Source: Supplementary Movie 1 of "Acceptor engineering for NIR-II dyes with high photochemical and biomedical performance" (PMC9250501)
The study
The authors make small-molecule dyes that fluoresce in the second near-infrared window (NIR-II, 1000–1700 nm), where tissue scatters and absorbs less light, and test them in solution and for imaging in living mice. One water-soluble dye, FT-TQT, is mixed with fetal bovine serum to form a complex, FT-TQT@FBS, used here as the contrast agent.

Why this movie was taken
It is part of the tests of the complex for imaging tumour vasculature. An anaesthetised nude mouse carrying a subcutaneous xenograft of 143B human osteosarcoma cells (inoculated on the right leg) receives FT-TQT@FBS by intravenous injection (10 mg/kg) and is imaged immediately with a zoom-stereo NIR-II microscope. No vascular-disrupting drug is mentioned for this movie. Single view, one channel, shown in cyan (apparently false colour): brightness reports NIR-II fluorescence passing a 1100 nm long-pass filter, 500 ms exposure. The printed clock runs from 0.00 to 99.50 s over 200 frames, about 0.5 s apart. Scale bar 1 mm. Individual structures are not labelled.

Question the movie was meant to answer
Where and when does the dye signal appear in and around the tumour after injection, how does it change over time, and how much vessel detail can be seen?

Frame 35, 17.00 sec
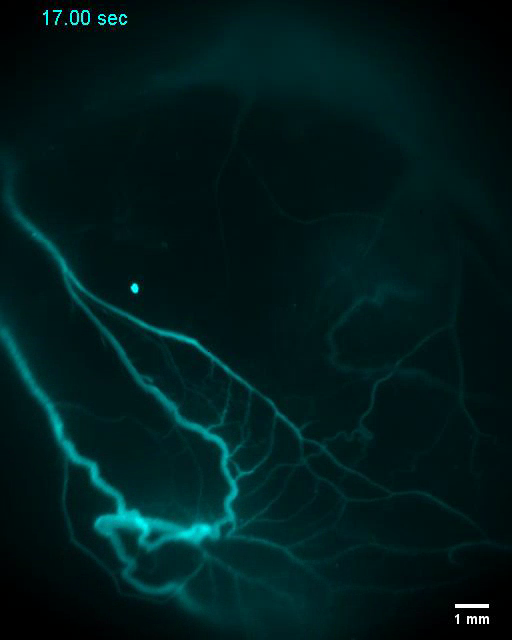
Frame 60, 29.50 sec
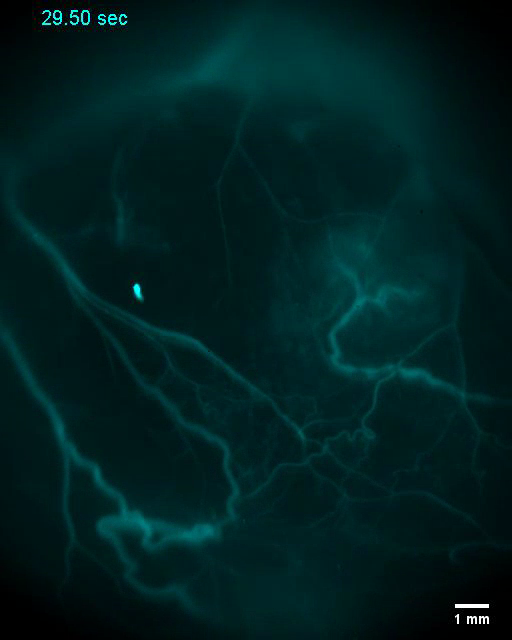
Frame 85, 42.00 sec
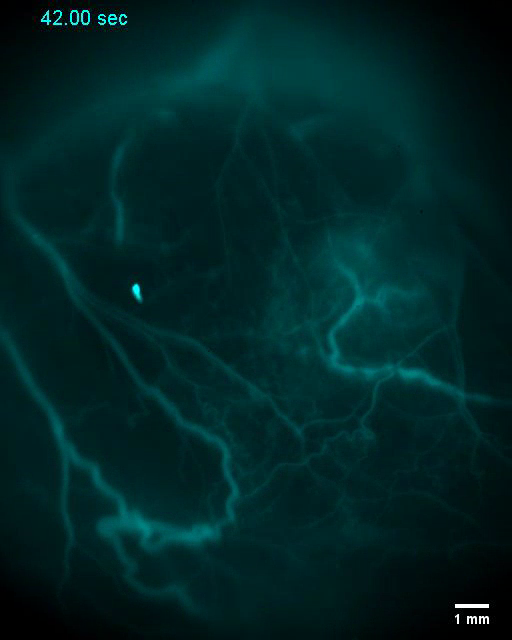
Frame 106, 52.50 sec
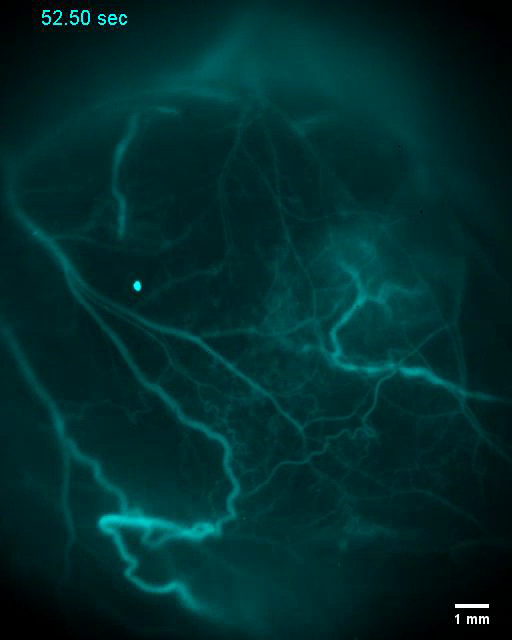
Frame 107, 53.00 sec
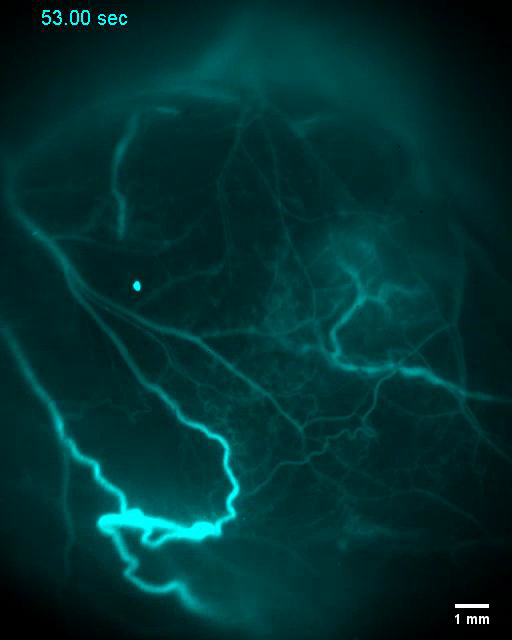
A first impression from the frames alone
Two arteriole contacts light the inner vein directly on both dye pulses, suggesting arteriovenous shunting. Seen: at about 7-9 s, and again at 55.5-56.5 s, thin vessels leave the inner artery and reach the inner vein. The vein brightens from those contacts while its stretch nearer the coil stays dim. The same two contacts light first on both passes, only seconds after arterial arrival and before the vein's converging tributaries. Known: blood normally crosses a capillary bed before reaching a vein, and shunts occur in some tumours and in skin. Inference: these are direct shunts or very short capillary paths. Projection overlap alone would not make the vein fill onward from the contacts.

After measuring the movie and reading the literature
Apparent artery-to-vein shortcuts may be vein-to-vein links
In one mouse, two thin vessels light a neighbouring vein first on both dye pulses, but the vessel feeding them cannot be shown to be an artery and may itself be a vein carrying freshly injected dye, so an artery-to-vein shortcut is not established.

What could not be tested comes first. One mouse and one movie show this first pass. The vessel that brings in the dye starts outside the field, and nothing marks arteries or veins. The other movie begins minutes after injection.

The observation holds on 2 of 2 large pulses. Thin branches run from the winding inner vessel to a neighbouring vein and light it at two points before the rest. On pulse 1 the points light at 7.0-7.5 and 8.5-9 s, and the stretch between and beyond them at 10-10.5 s. On pulse 2 both light at 55.5 s and the rest at 56.5-57 s. Drift does not explain it. They are the first of a row of branches.

The claim of arteriovenous shunting needs the inner vessel to be an artery. That is doubtful. Dye does not come down the outer vessel: on both pulses it appears at the bottom and in the coil, then runs up outer and inner vessels together. The inner vessel and the vein run into what looks like one trunk, which also takes late-filling side vessels. A fine arteriole-like tree on the right starts later than the coil, by about 3 s on pulse 1 (7 of 7 sites, off-vessel controls flat) and by 1-2 s on pulse 2. The second pulse is larger than the first, as a second push on the syringe would give. Injection was by tail vein. My best reading, about 55%, is injectate passing through leg veins before the arterial phase, with vein-to-vein links.

Several measurements do not help it. The trunk has a single peak that widens from 7 to 9-10 pixels without moving sideways at two of three sites, so an artery lying over a vein is not excluded. Washout at a fixed brightness clears the far ends of both long vessels before the coil ends, opposite to the expected order, though the brighter coil biases this. The right-hand tree may be slow rather than truly arterial. A coil fistula (15%) and the first reader's shunts (15%) remain open.

The paper shows these frames in Fig. 5f, names a major vessel and branches, and stops its plots at 25 s. It assigns no artery or vein. The nearest opened study, PMC5363551, timed tail-vein first passes from an identified supplying artery; that step is missing here. The result is mainly a caution. Repeating the first pass after injection at a site away from the tail would separate the readings.

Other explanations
(A) Large arteriovenous fistula at the coil, about 15%: bottom vessel arterial, inner and outer vessels its draining veins. For: coil to trunk in 0.5-1 s, tortuous coil. Against: fills 1-3 s before the right-hand tree; pulse train looks like pushes. The two contacts would again be vein-to-vein. (B) The first reader's arteriole-to-vein shunts or very short paths, about 15%: contacts fill first and the vein fills onward on 2 of 2 pulses; branches clear at the inner-vessel end first (10.0 s) and at the contact last (12.5-14 s), so flow keeps running toward the vein; trunk overlap not excluded. Against: early filling before the right-hand tree; dye takes about 2 s from branch origin to contact on both pulses for contact 1, not clearly faster than an ordinary capillary path. (C) All arterial, collateral arcade, about 8%: against, the trunk takes late-filling side vessels. (D) Contacts are only projection overlap, about 5%: against, the vein fills onward from each. (E) Drift, exact frame repeats or noise, about 2%; saturation hides the inner vessel's plateau but not onset order.

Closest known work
Nearest opened paper: PMC5363551 (opened, passages): first-pass movies at 22.3 frames/s after lateral tail vein dextran in xenografts in back window chambers; arterial side fills before venous side, supply times measured from an identified supplying artery. Same: tail vein bolus, xenograft, first pass. Differs: site, identified arteries, no report in the passages read of injectate lighting local veins first. What is left as new is only an unproven filling order in one mouse. PMC9250501 (opened): source, same frames, no vessel identity. PMC7303218 (opened, passages): tail-vein NIR-II hindlimb imaging; no tumour first pass in the passages read. PMC2626246 (opened, passages): tail-vein ICG in mouse hindlimb; perfusion maps. PMC6584644 (abstract only): arteriovenous shunting in human glioblastoma by MRI. PMC10161912 (abstract only): human vein-to-vein shunts seen during retrograde treatment.

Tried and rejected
Widths for taper: too noisy. Trunk cross-profiles for merging versus overlap: undecided. Washout order for flow direction: against my reading but biased by brightness. Low-threshold onsets for the contacts on pulse 1 in a check (6.5 and 5.5 s) come from scatter of 2-3 grey levels; visual and a check onsets used. Right-tree pulse-2 onset varied by method: 53.5 s, 54.0-54.5 s, 53.5-54.5 s with off-vessel controls. Top vessel onset 16-18 s and left-up vein too faint for firm timing. Searches for tail-vein reflux into leg veins found nothing specific.

